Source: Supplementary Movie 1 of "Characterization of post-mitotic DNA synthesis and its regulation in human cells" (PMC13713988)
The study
The authors examine DNA synthesis that takes place in G1, after mitosis, in cultured human cells, mainly the U-2 OS cancer cell line. To deplete proteins only in G1, they use the CDK4/6 inhibitor Palbociclib, intended to hold cells in G1, and the mitotic inhibitor colcemid, intended to stop any escaping cells from passing through mitosis. They test these conditions by live imaging.

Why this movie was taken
It is the untreated member of a set of three; the other two movies show cells given Palbociclib alone or Palbociclib plus colcemid. These cells received no drug. All express histone H2B tagged with GFP, which marks chromatin and is shown in greyscale. Single panel, automated widefield fluorescence microscope, 20x air objective, 37 °C and 5% CO2. One image every 15 min; the printed clock (h:min:s) runs from 00:00:00 to 24:30:00. Scale bar 20 µm.

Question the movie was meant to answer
How do the nuclei of untreated cells behave over about one day, including whether and how often they go through mitosis, as a reference for the drug-treated cells?

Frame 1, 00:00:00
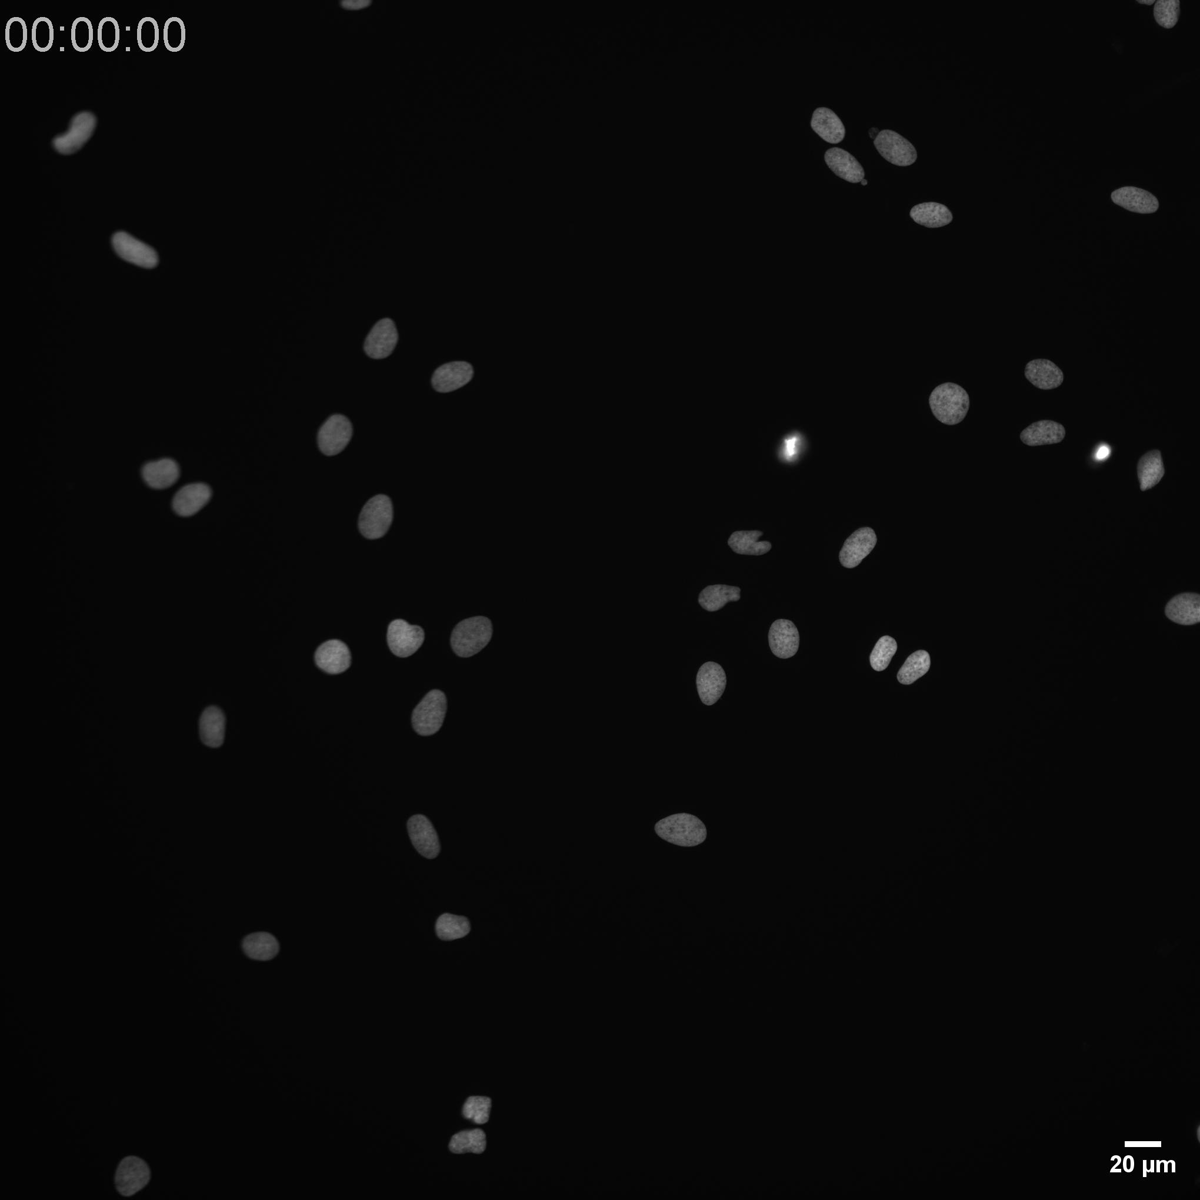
These are cultured human cells, probably U-2 OS, seen only through their chromatin: H2B-GFP sits in nucleosomes, while cytoplasm and spindles are unlabelled. In cycling cells, CDK4/6 with cyclin D helps inactivate Rb and carry G1 cells into S phase. After G2, CDK1 drives mitosis: chromosomes condense, the nuclear envelope breaks down, and a microtubule spindle parts the sisters, whose chromatin then decondenses in new G1 nuclei. Palbociclib blocks the first step and colcemid the spindle. With neither drug here, the movie asks how often cells divide when left alone.

The population looks unsynchronised. Most of the roughly three dozen nuclei are in interphase, with smooth oval outlines and finely textured, decondensed chromatin; H2B alone cannot separate G1, S and G2. One cell holds a compact, very bright, irregular chromatin mass, probably mitotic, its haze fitting a rounded cell rising out of focus. A smaller, smoother bright body could be a mitotic plate or the pyknotic chromatin of a dying cell; later frames should decide. Small, closely paired nuclei, especially the lobed pair at the lower edge, are probably sisters in early G1. Tiny chromatin bodies beside two nuclei in the upper group look like micronuclei, common in cancer lines with segregation errors.

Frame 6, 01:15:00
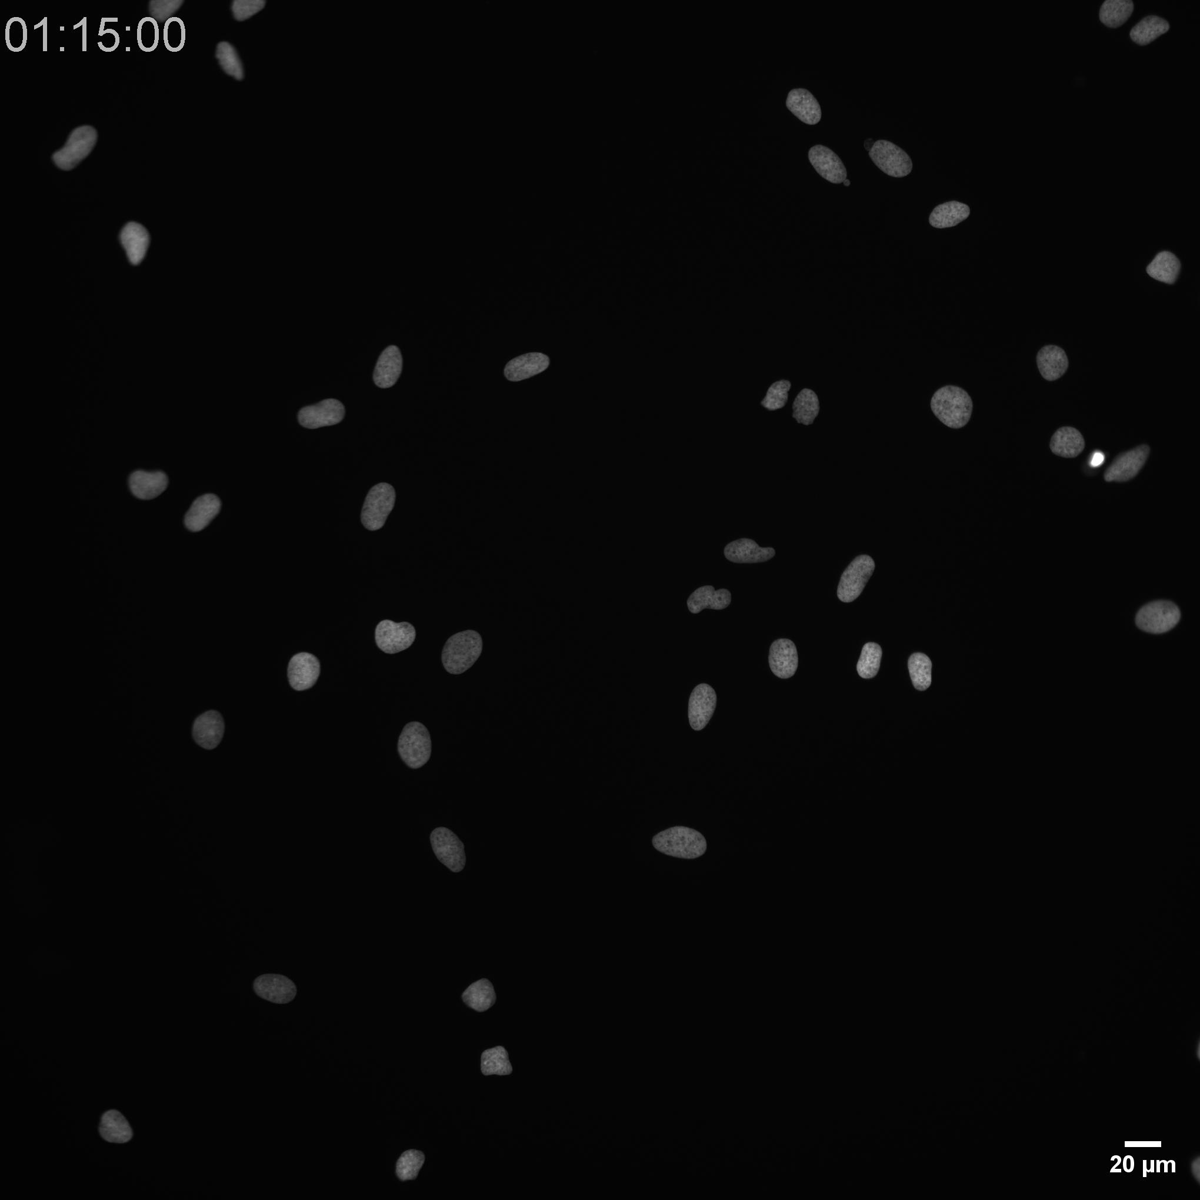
The untreated population completes its first visible mitosis: the irregular chromatin mass was indeed mitotic. By 00:15 its chromatin has parted into two compact sets, so APC/C has presumably triggered cyclin B and securin destruction, freeing separase to cut cohesin. By 00:30 both sets are dimmer, lobed daughter nuclei, since the same H2B-GFP spreads through more volume as CDK1 activity falls, chromatin decondenses and envelopes probably reform. Exit is fast; afterwards the early G1 nuclei slowly expand and smooth, and one still looks indented at 01:15.

The second bright body stays small, smooth and condensed for 75 minutes without separating, which favours pyknotic chromatin of a dying or dead cell over a mitotic plate, though arrest is not excluded.

The lobed pair at the lower edge moves apart to about 75 µm, as expected if cytokinesis has freed sisters to migrate. No other visible nucleus condenses, and the micronuclei beside the upper group persist.

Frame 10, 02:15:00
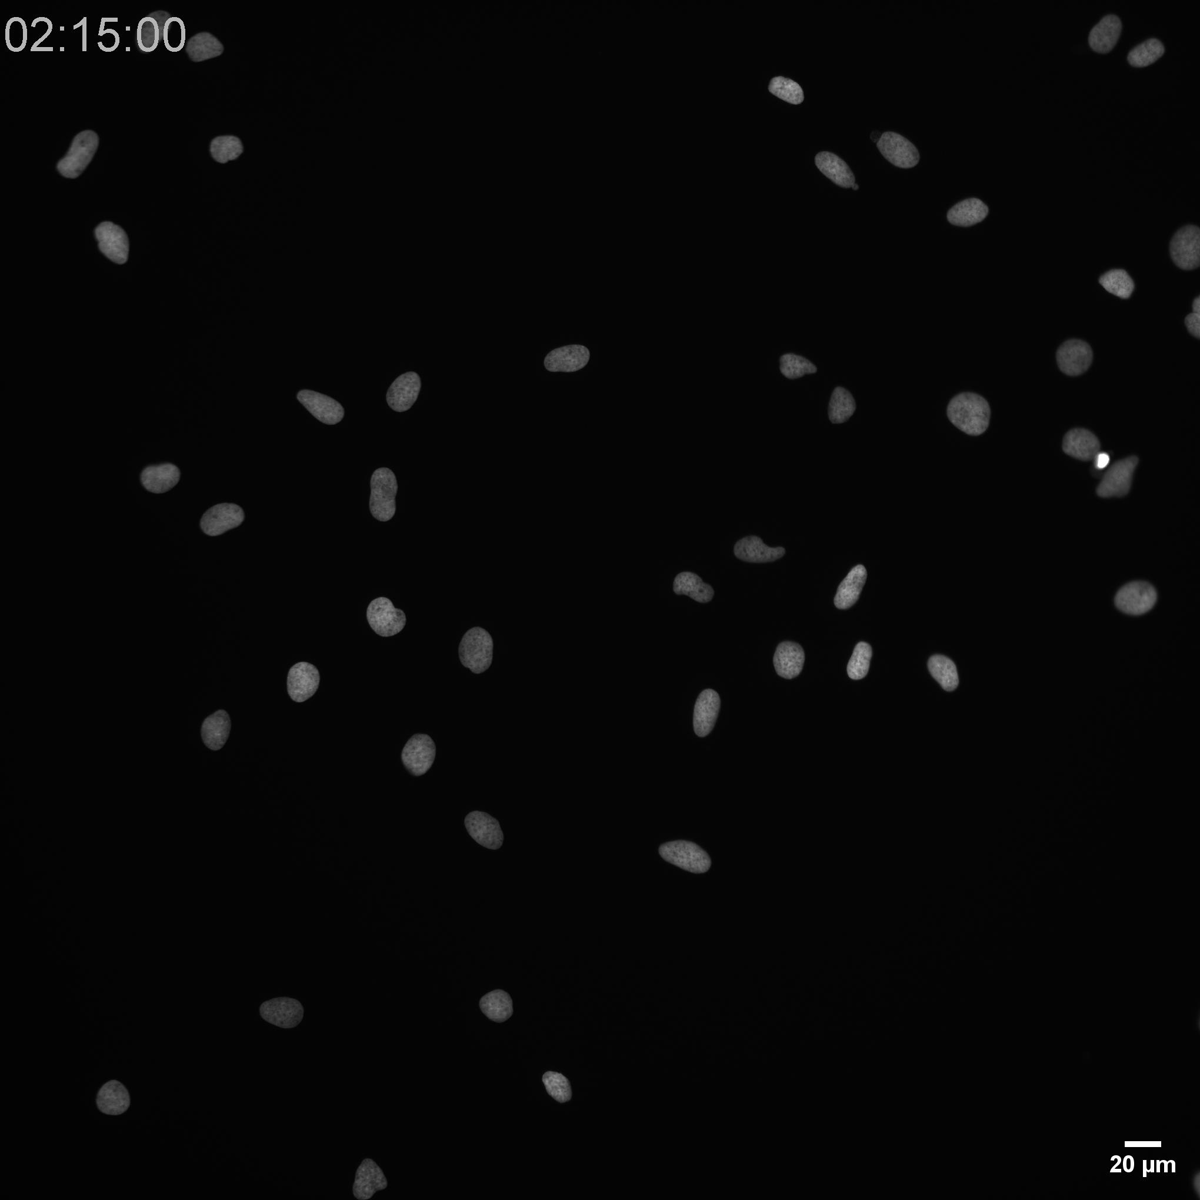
The population spends this hour in interphase: no nucleus visibly condenses its chromosomes or divides, as expected when mitosis takes roughly an hour of a cycle lasting about a day. The crinkled, closely paired nuclei, probably the daughters of the earlier division, become smoother and move from about 18 to 33 µm apart. Chromatin decompaction and nuclear import probably round out their envelopes while the daughter cells spread and crawl away. The lower-edge pair likewise separates further, to about 115 µm.

Other cells migrate too. One near the upper left carries its nucleus roughly 50 µm, and the nucleus goes from elongated to rounder, probably as cytoskeletal tension on it changes. Two nuclei in the upper and central groups become narrower and brighter; compression or tilting could explain this, as could early condensation, so neither counts as mitotic yet.

The small condensed body has now stayed unsplit for 135 minutes, strengthening the case for pyknosis, and lies against its neighbours. Both micronuclei persist.

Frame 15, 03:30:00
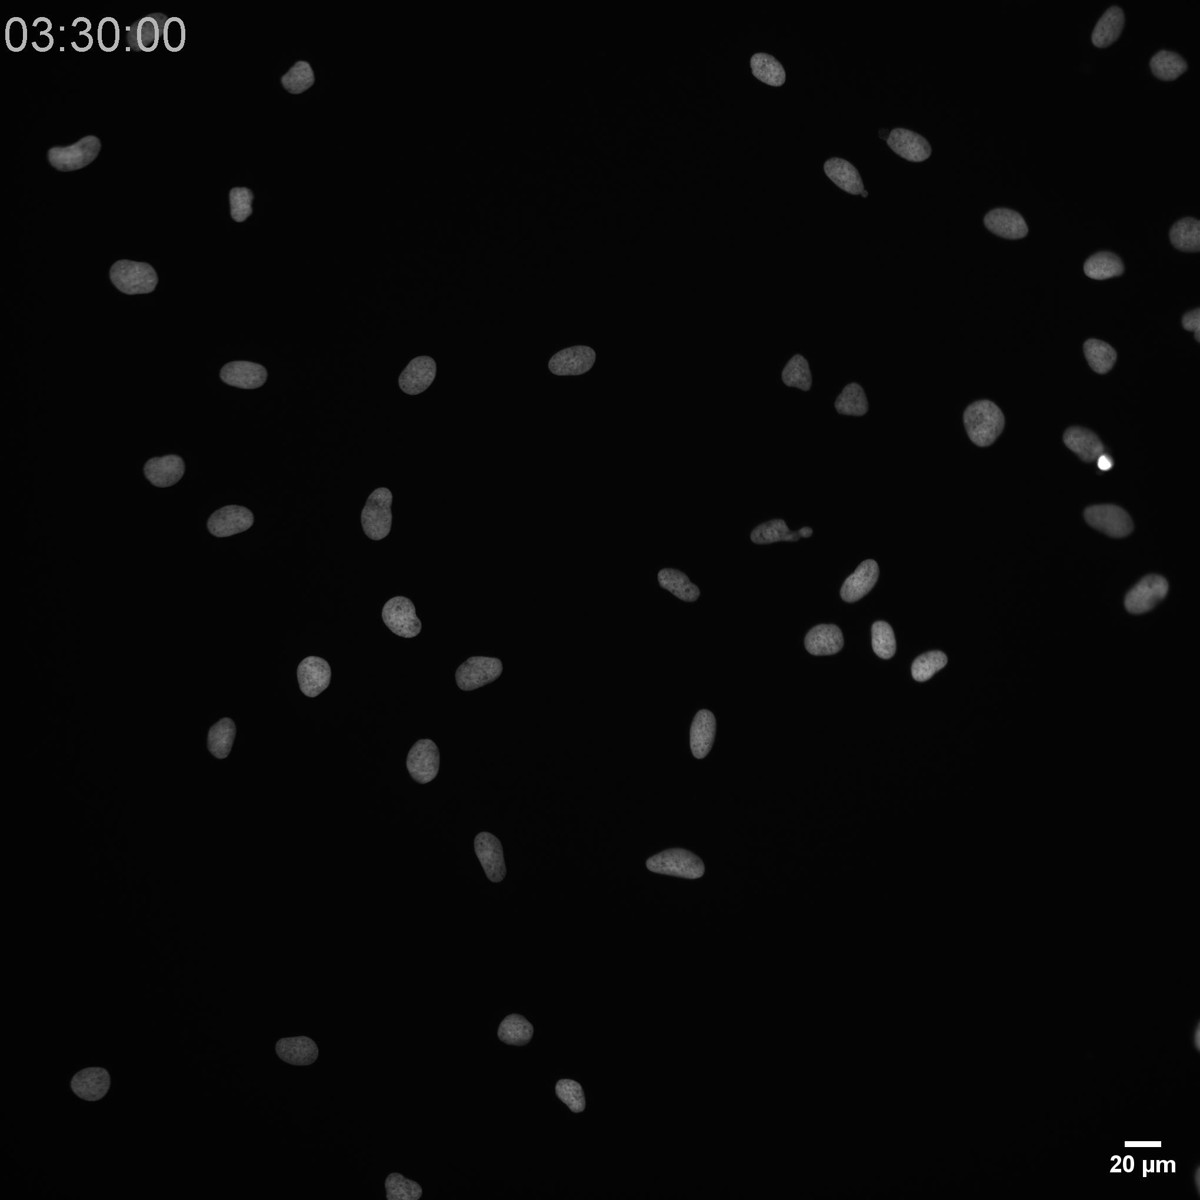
The population stays in interphase, with cell movement and nuclear reshaping but no chromosome condensation or separation. The narrow, bright nuclei noted earlier in the upper and central groups become broader or dimmer, so compression or tilting fits better than early prophase. No division since the first is a short window for a few dozen unsynchronised cells, and does not suggest arrest.

One central cell deforms its nucleus strongly: a blunt lobe narrows into a tail by 03:00, then a bead on a thin chromatin neck by 03:30. Actomyosin or microtubule forces are probably acting on a locally weak lamina. The bead remains attached, so this could retract or pinch off; a chromatin bridge remnant is another possibility.

One upper-left cell carries its nucleus about 55 µm. The first division's probable daughters stop separating, near 33 µm. The small condensed body remains unsplit at 210 minutes; one neighbouring nucleus moves away and becomes oval, while the other stays beside this probable dead-cell remnant.

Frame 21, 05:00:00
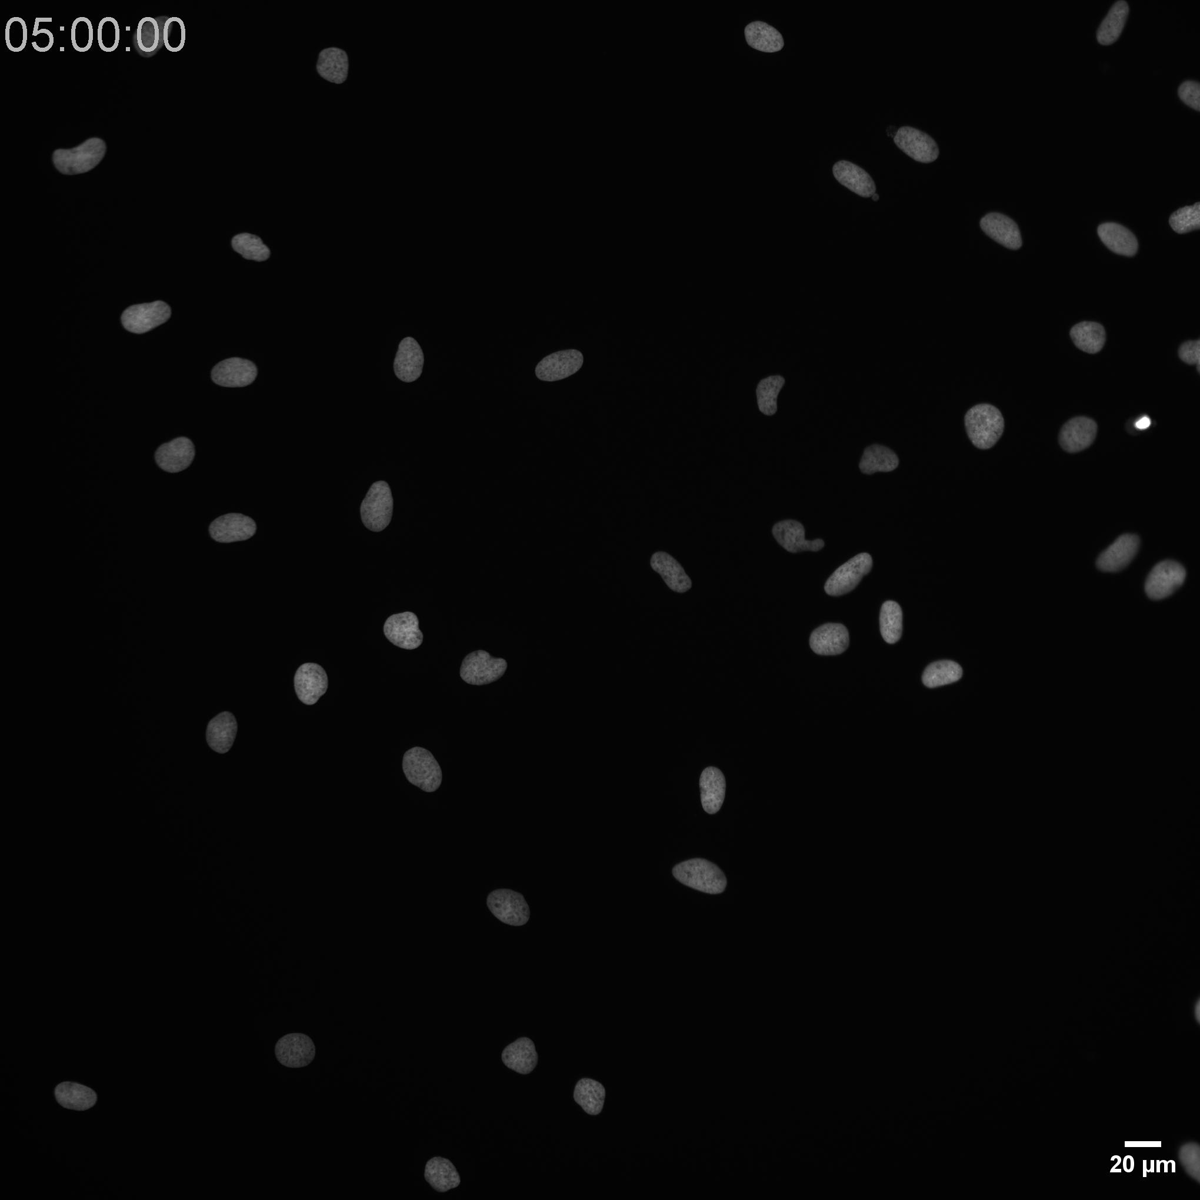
The untreated population stays in interphase for another 90 minutes: no chromatin condenses or separates, so the first mitosis remains the only one completed in five hours. With a few dozen unsynchronised cells, that may reflect chance or slow cycling, and H2B cannot show whether cells are advancing through G1, S or G2.

The central cell's nuclear protrusion partly recovers. Its bead and thin neck become a shorter, thicker finger still continuous with the nucleus, arguing against pinching off. Probably the squeezing force eased and elastic lamina and chromatin drew the lobe back, though a chromatin bridge remnant is not excluded.

The first division's probable daughters separate from about 33 to 70 µm, so their earlier halt was only a pause; both nuclei keep changing shape, probably under the forces of crawling.

The condensed body swings around its neighbouring nucleus, then parts from it by 05:00. Still compact and unsplit after 300 minutes, it behaves like loosely attached pyknotic debris rather than a mitotic cell. Both micronuclei persist.

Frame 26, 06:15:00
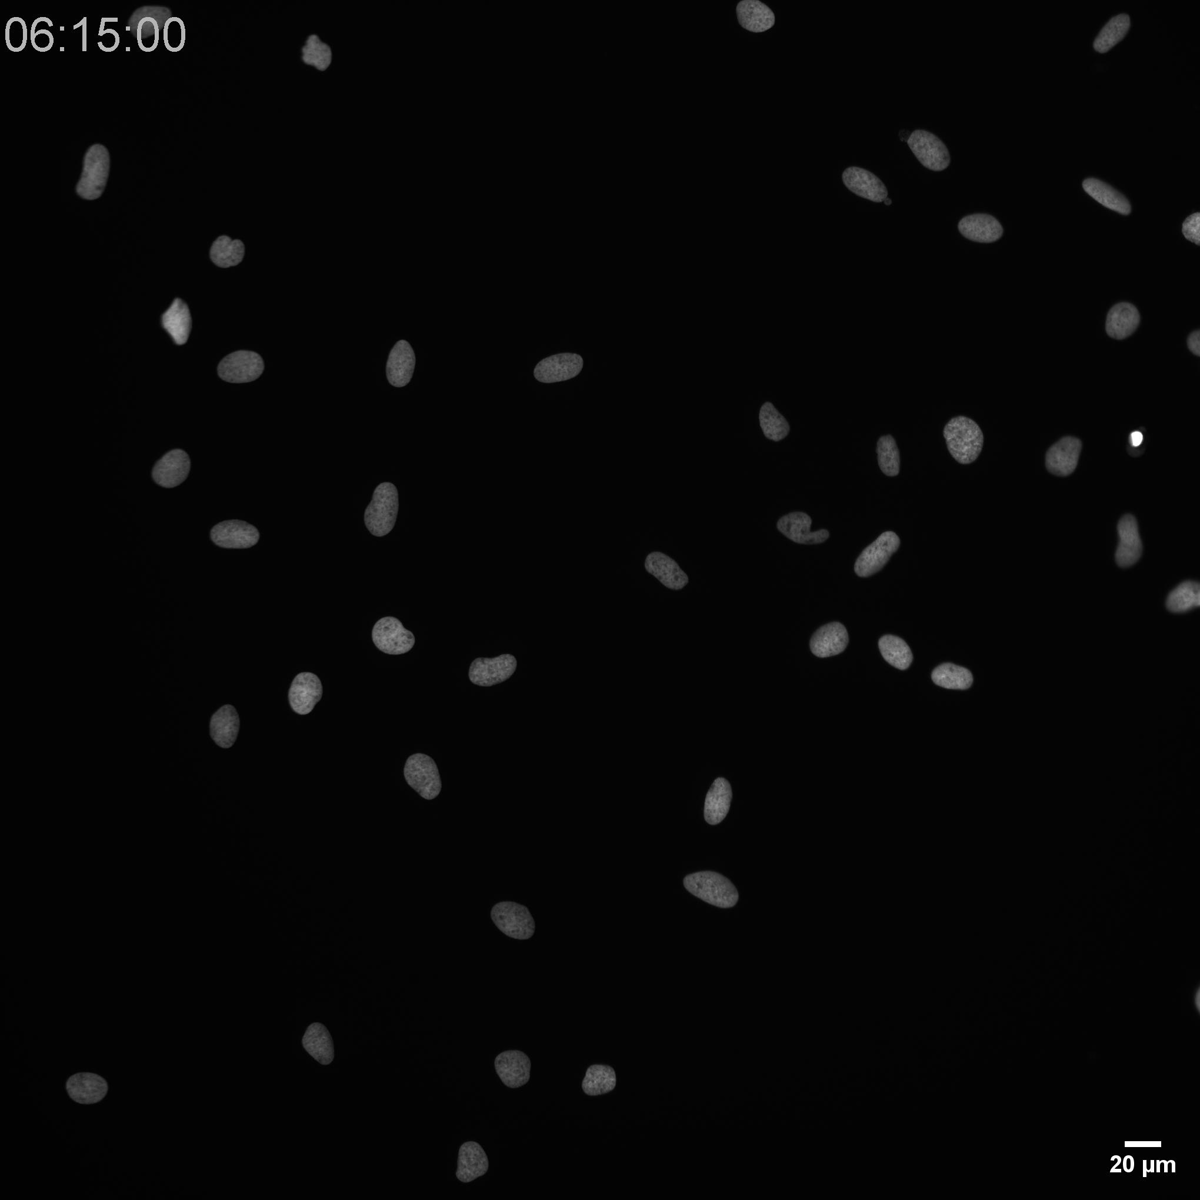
The untreated cells remain in interphase through 06:15, with no chromosome separation, so the population has still completed just one division. One upper-left nucleus deserves watching: its H2B-GFP brightens as the nucleus narrows from about 05:30 and takes on an angular outline with pointed ends by 06:15. Tension from a retracting or turning cell probably packs the same chromatin into a smaller projected area. Early condensation is possible, but no distinct chromosomes or rounded mitotic mass have appeared. A large nucleus right of centre, its chromatin slightly coarser by 06:15, could be a G2 cell.

The central cell's nuclear protrusion loses its bead and narrow neck, becoming an evenly thick finger that curves beside the nuclear body. The whole nucleus keeps a span of about 30 µm, so the lobe is being reshaped, not drawn out further. Chromatin probably refills the neck as local squeezing eases, although the cell has not let the lobe retract.

The first division's probable daughters have smoother, more oval nuclei and stay roughly 65–70 µm apart. A small upper-left nucleus instead becomes lobed again, showing that interphase nuclei also wrinkle without dividing. The pyknotic body remains compact, and both micronuclei persist.

